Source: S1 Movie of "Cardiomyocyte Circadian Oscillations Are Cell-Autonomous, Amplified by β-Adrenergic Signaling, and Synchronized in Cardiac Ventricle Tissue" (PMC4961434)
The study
The authors culture ventricle explants or dispersed cardiomyocytes from 2-day-old mice carrying PER2::LUC, a bioluminescent reporter of clock gene expression, some also with the calcium sensor GCaMP3. They ask how clock rhythms relate to heart muscle function and to contact between cells.

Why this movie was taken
Dispersed cultures are enriched for cardiomyocytes but still contain fibroblasts, so short videos were used to help identify cell type. This one shows a single cardiomyocyte in dispersed culture on an inverted microscope, in bright field, apparently with a 40x objective. It is a single panel with no fluorescent marker; contrast comes only from transmitted light. No drug treatment is mentioned. The exact genotype of this cell (PER2::LUC with or without GCaMP3) is not stated. The smaller rounded objects beside the cell are not identified in the paper. No clock or scale bar is visible, and the frame interval is not given.

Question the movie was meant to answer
What, if anything, does the isolated cell do over the recording, in which parts of it, and with what timing?

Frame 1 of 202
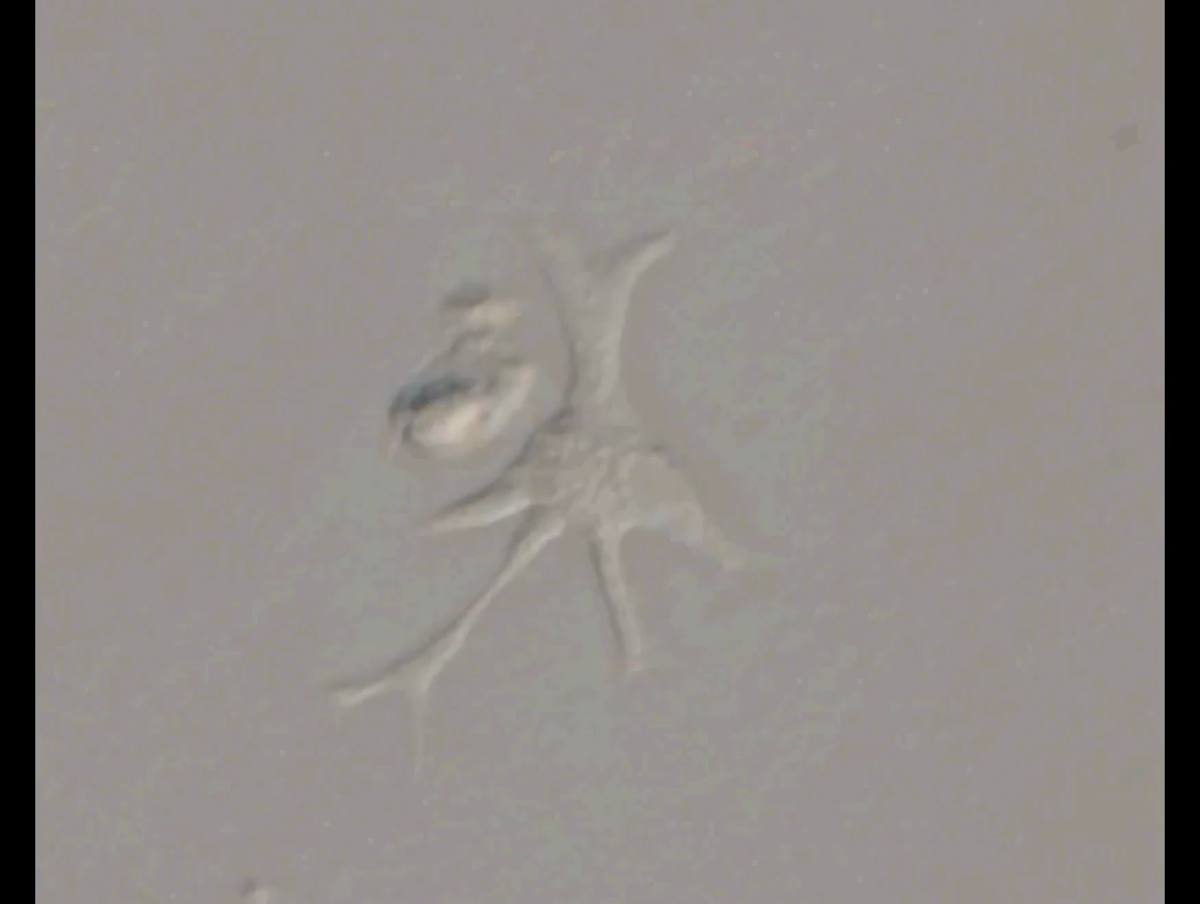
An isolated neonatal ventricular cardiomyocyte has spread on the dish and holds itself there by several tapering arms: a broad forked one on one side of the body, and thinner ones, one of them branched at its tip, on the other. These arms probably end in adhesions, so any force the cell makes would pull against fixed points. The thicker, granular centre probably holds the nucleus, mitochondria and much of the contractile machinery, although bright field at this resolution shows no sarcomeres.

Neonatal cardiomyocytes in culture are known to beat often without nerve or pacemaker input. Spontaneous depolarisation opens L-type calcium channels, calcium release from the sarcoplasmic reticulum through ryanodine receptors amplifies the signal, and myofibrils shorten until SERCA and sodium-calcium exchange clear the calcium. Fibroblasts lack this rapid cycle, so rhythmic twitching would identify the cell better than its outline, since a stellate shape could belong to either type. The circadian clock runs over about a day, far too slowly to show in a short clip.

No other spread cell touches this one in view, so a beat would probably arise within it. The rounded objects alongside may be dead or unattached cells. One still cannot show whether the cell is relaxed, contracted or quiescent, so this outline should not be taken as its resting shape.

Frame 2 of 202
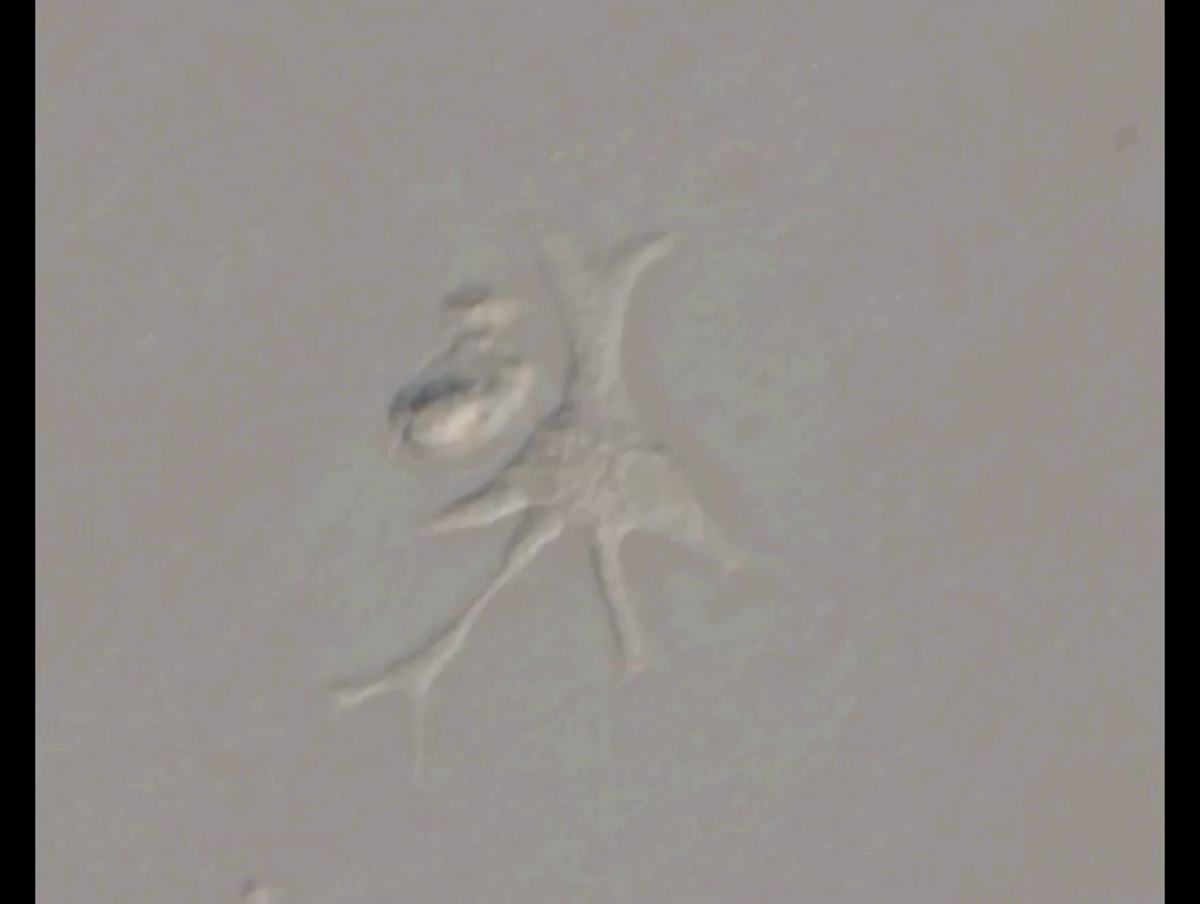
The cardiomyocyte is relaxing: the cell was caught in a contraction in the first frame, and its parts now spring back outward together. The neck of the forked arm moves away from the body, the roots of the thin branched arm and of the short arm beside it slide outward, and the straight arm's root drops back to its own side. Each covers up to about 1% of the cell's span, while the large rounded neighbour hardly moves between the two frames, so this is neither dish drift nor the general softness of these opening frames.

Movement in opposite directions on opposite sides of the body is what lengthening myofibrils would produce as calcium is cleared from the cytosol, probably by SERCA and sodium-calcium exchange. It is incomplete here, because the neck and the thin arm's root are still short of where they will rest if the recoil continues. Recoil within one frame step suits heart muscle much better than a fibroblast. The arm tips hold nearly still, which fits the earlier guess that they are anchored.

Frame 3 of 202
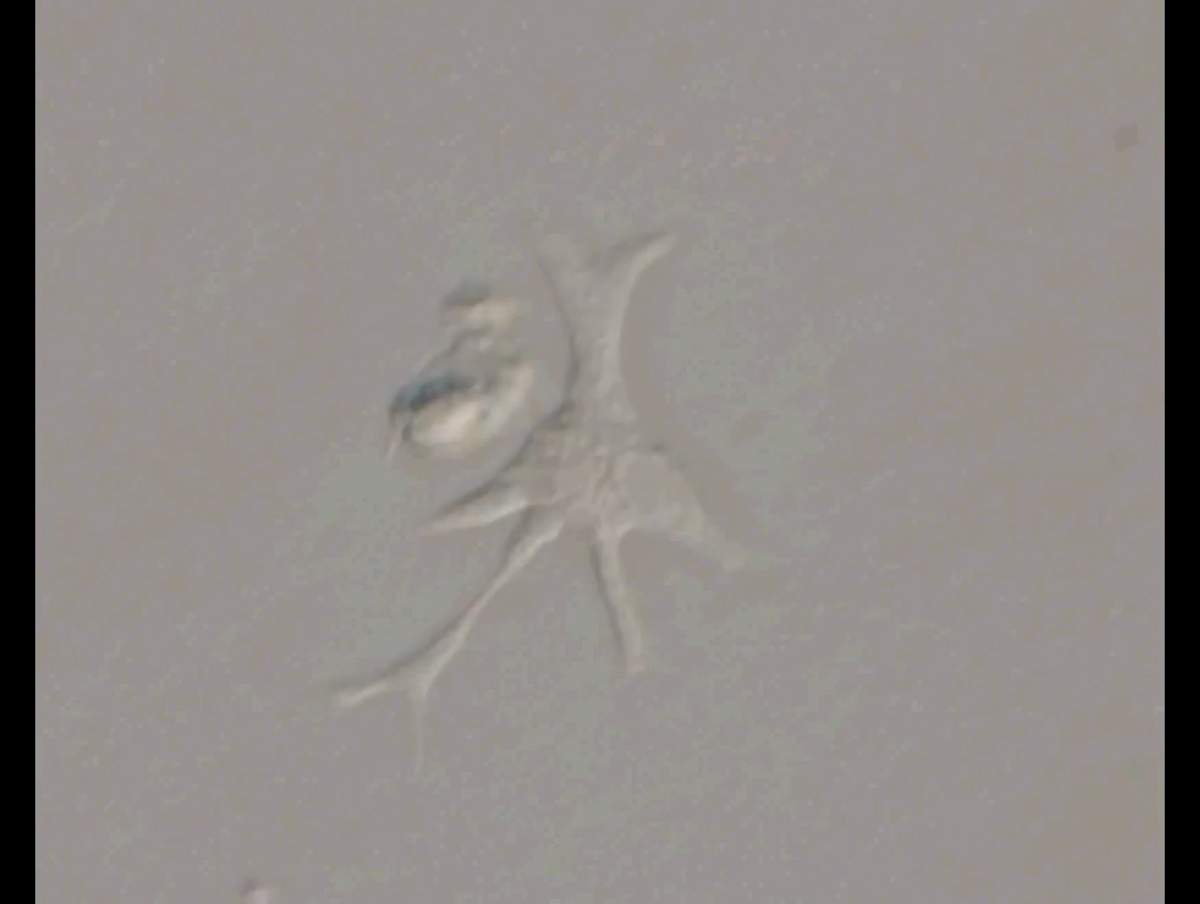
The cardiomyocyte finishes relaxing. The neck of the forked arm and the root of the thin branched arm make a last, smaller move outward, while the short arm's root and the junction between neck and body have already settled. The recoil has therefore taken about two frame steps, with the body edge settling before the neck and thin arm.

The myofibrils are now probably in diastole, with cytosolic calcium too low to develop visible force, and the stretched arms and elastic cytoskeleton have returned the body to length. General sharpening of the picture also affects the rounded neighbours, so only the last part of this move is near the limit of what can be read. Without a known frame interval, the relaxation time cannot be put in seconds. One contraction seen only as it ends cannot show a rhythm, but the cell is very unlikely to be quiescent.

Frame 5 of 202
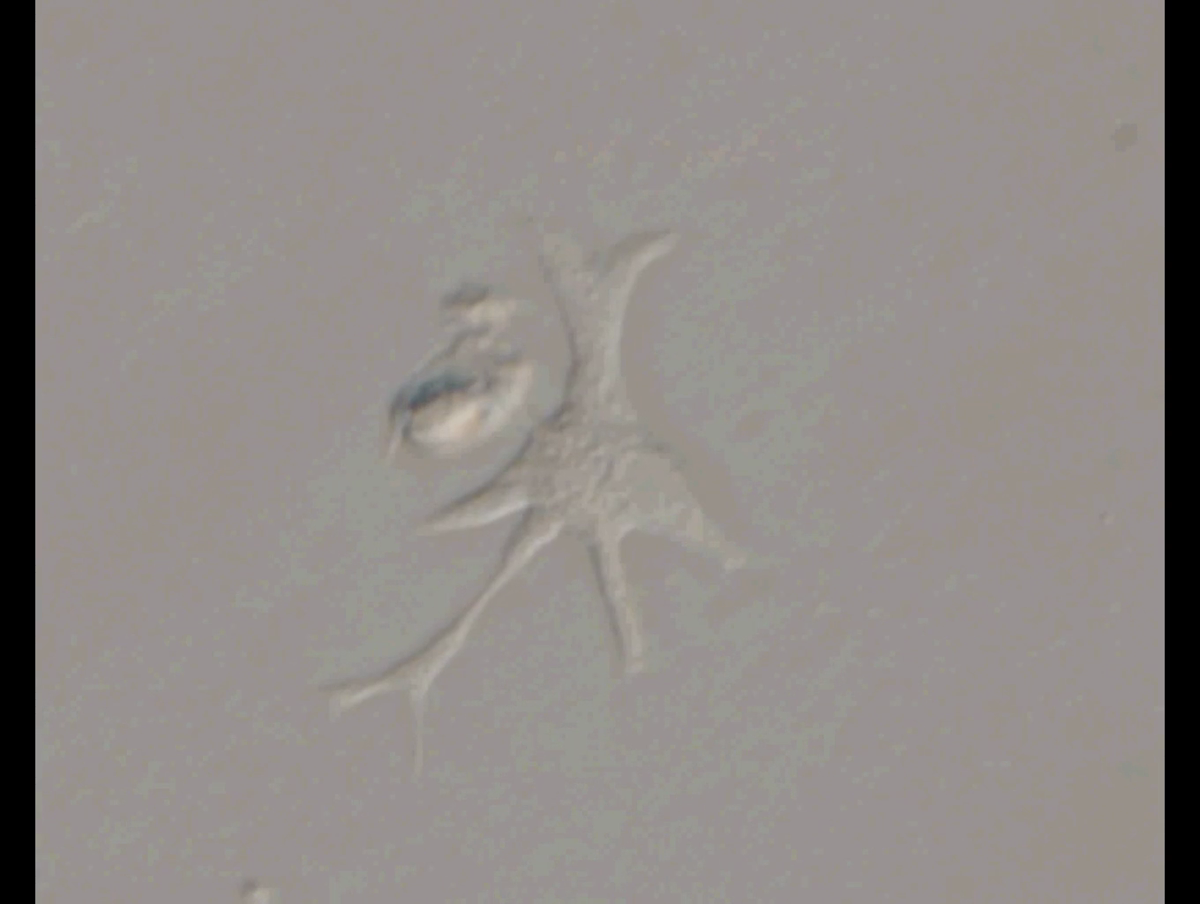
The cardiomyocyte is now at rest between contractions. The forked arm's neck, the junction between neck and body and the roots of the thinner arms hold their places from the previous frame to this one, and no arm tip is drawn inward. The granules in the centre look crisper, but so do the arm edges and the neighbouring rounded objects, so this is recovering video detail and not shortening.

The clearer view shows coarse granules crowded in the body and extending into the base of the forked arm, while the lateral flap is smoother and probably thinner. These are probably mitochondria and other organelles around the nucleus, and they can act as natural position markers when the myofibrils pull. This pause after the relaxation of the first frames is the true resting shape, when calcium is probably low and the sarcoplasmic reticulum is refilling for the next release.

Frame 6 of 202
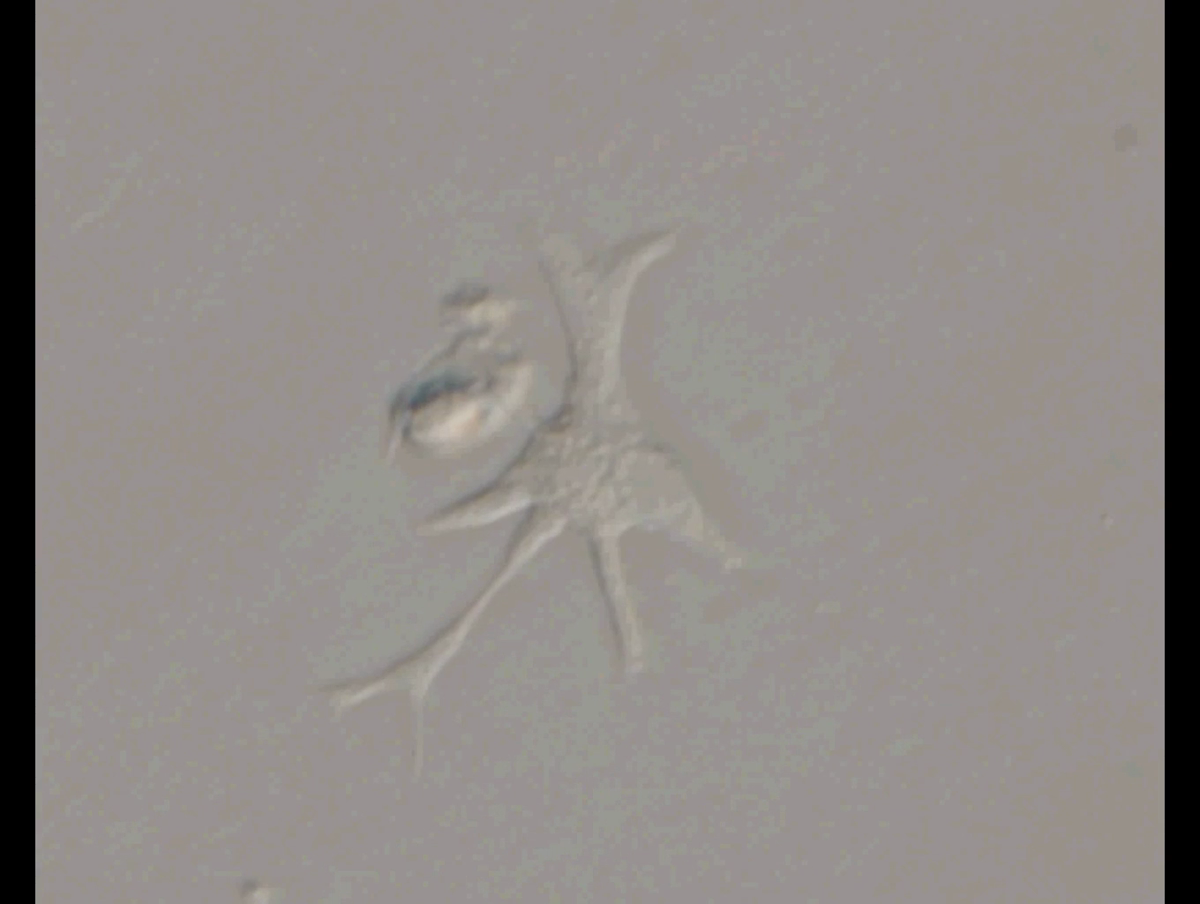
The cardiomyocyte contracts, within a single frame step of the rest before it. The neck of the forked arm is pulled toward the body, the roots of the thin branched arm and the short arm slide in from their side, and the straight arm's root is drawn up from below. These opposed movements converge on the granular body, each by about 1% of the cell's span, while the rounded neighbours stay still.

This is what myofibrils shortening around the body would do after a calcium release, although nothing here reports calcium. The far ends of the forked, branched and straight arms move several times less than their roots, so the arms are probably stretched between anchored tips and a shrinking centre. The earlier contraction relaxed only a few frames ago, so the cell has now contracted twice with a full rest between. That makes a spontaneously beating myocyte much the best reading.

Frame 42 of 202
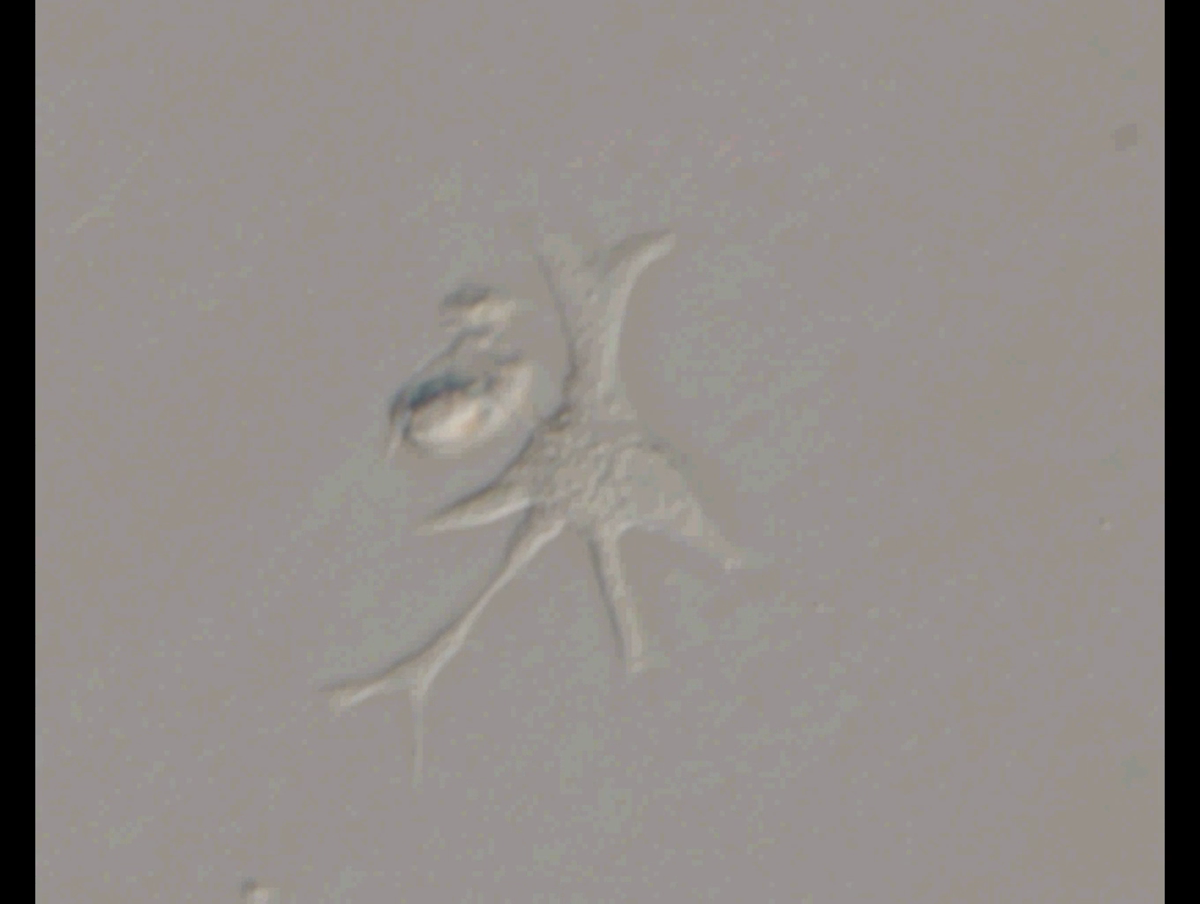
The cardiomyocyte has beaten repeatedly since frame 6 and is contracting again now. Five further beats peak near frames 11, 18, 24, 31 and 36, and at frame 42 the neck of the forked arm and the roots of the thin, short and straight arms are once more being drawn toward the body. The beats are 5 to 7 frames apart. Each holds the cell shortened for about one or two frames, then lets it return to the same resting shape.

The movement fades along the anchored arms. The thin arm's root travels several times farther than its middle, and its branched tip and the straight arm's tip scarcely move, so the probable integrin adhesions hold. The short arm is an exception: most of its length slides with its root, so it is probably less firmly attached. The lateral flap also moves little. Calcium release and removal are presumably completing one cycle per beat, since no contracture builds up. A rate in seconds cannot be given without the frame interval.

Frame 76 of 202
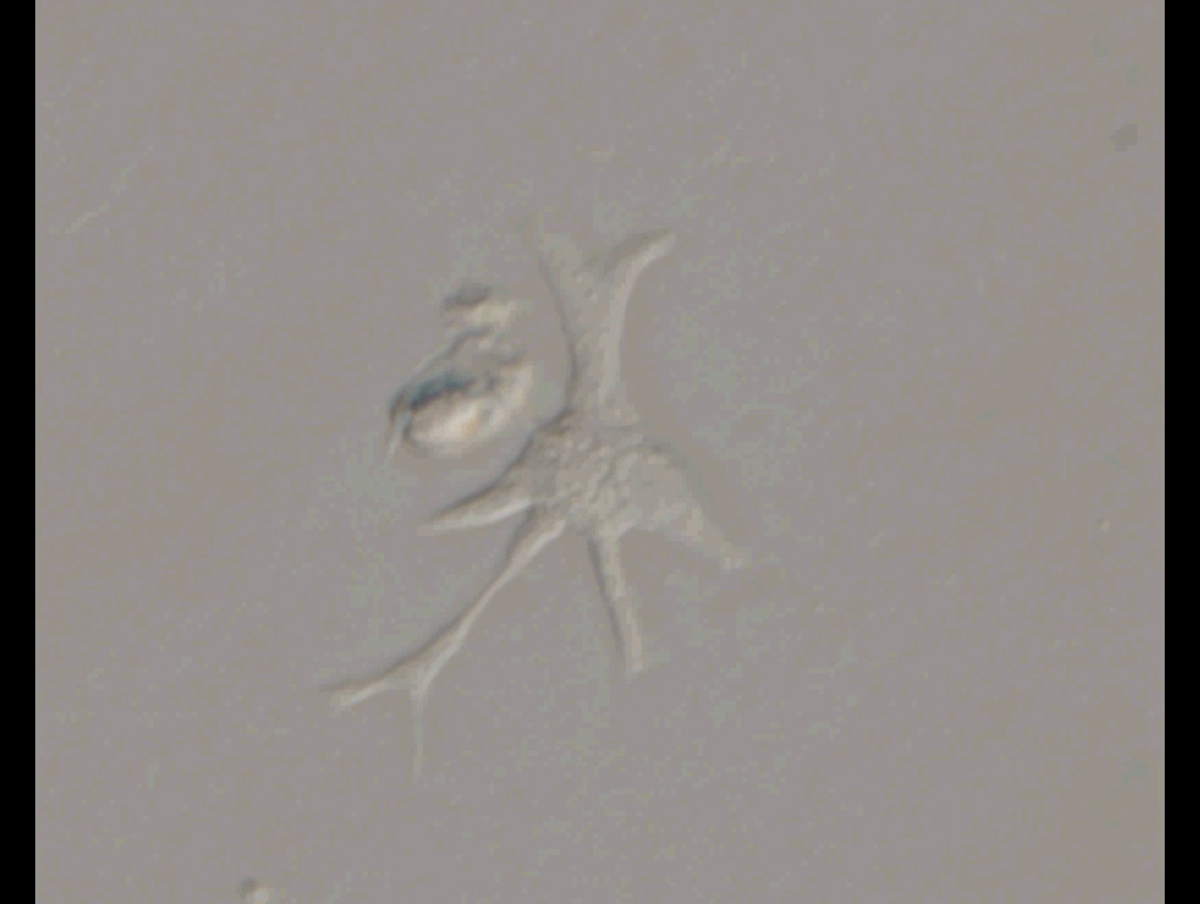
The cardiomyocyte is at the height of another contraction, with the neck of the forked arm pulled into the body and the thin and short arm roots drawn in. It has kept beating since frame 42, with peaks near frames 47, 52, 57, 63 and 72 before this one. Spacing is less even than before, because one gap lasts about nine frames while most are four to six.

This beat shows two steps. At frame 75 the junction and upper body first move toward the forked arm while the neck beyond holds still, and one frame later they reverse and the neck is pulled down. The same order shows at frames 46 to 47 and 56 to 57. Shortening probably starts near the base of the forked arm, then takes in the rest of the body and overpowers the first pull. At frame 60 the first step occurs alone and no full beat follows at once, perhaps a contraction that stayed local. The cell relaxes fully between beats, with no rounding or blebbing that would suggest calcium overload.

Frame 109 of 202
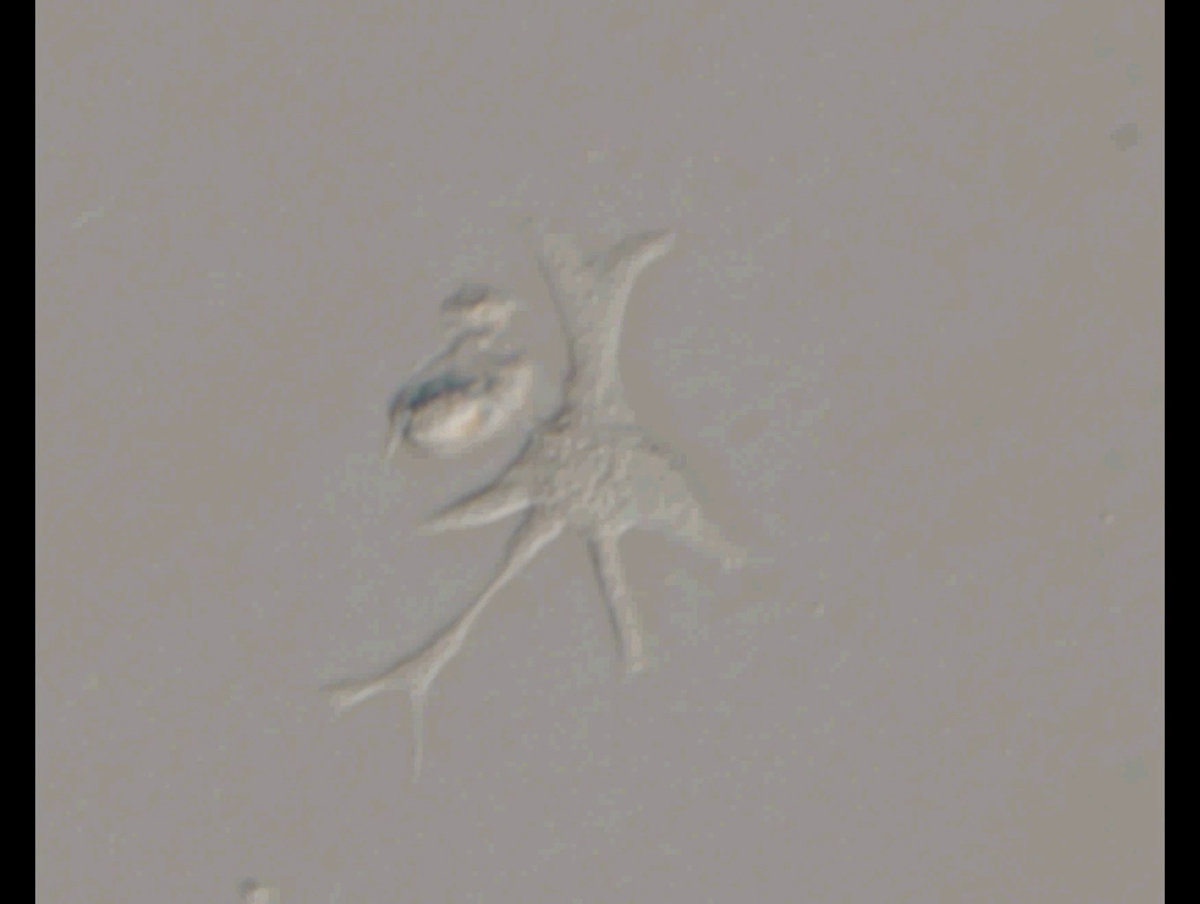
The cardiomyocyte is entering another contraction, with the neck of the forked arm and the thin and short arm roots moving toward the body. Since frame 76 it has relaxed and beaten about every five or six frames, near frames 81, 86, 91, 97 and 102, and the present beat follows a slightly longer pause.

The strokes are about as large as those in the first part of the recording, so the cell shows no sign of tiring and calcium handling has probably kept pace with the rhythm. At frames 80 and 90 the junction again moves toward the forked arm one frame before the main stroke pulls it back. The arm tips hold while their roots move, and the rounded neighbours do not follow the beat. The cell pulls against its attachments without slipping, and beats this brief are far too fast for crawling or for a clock-driven change.

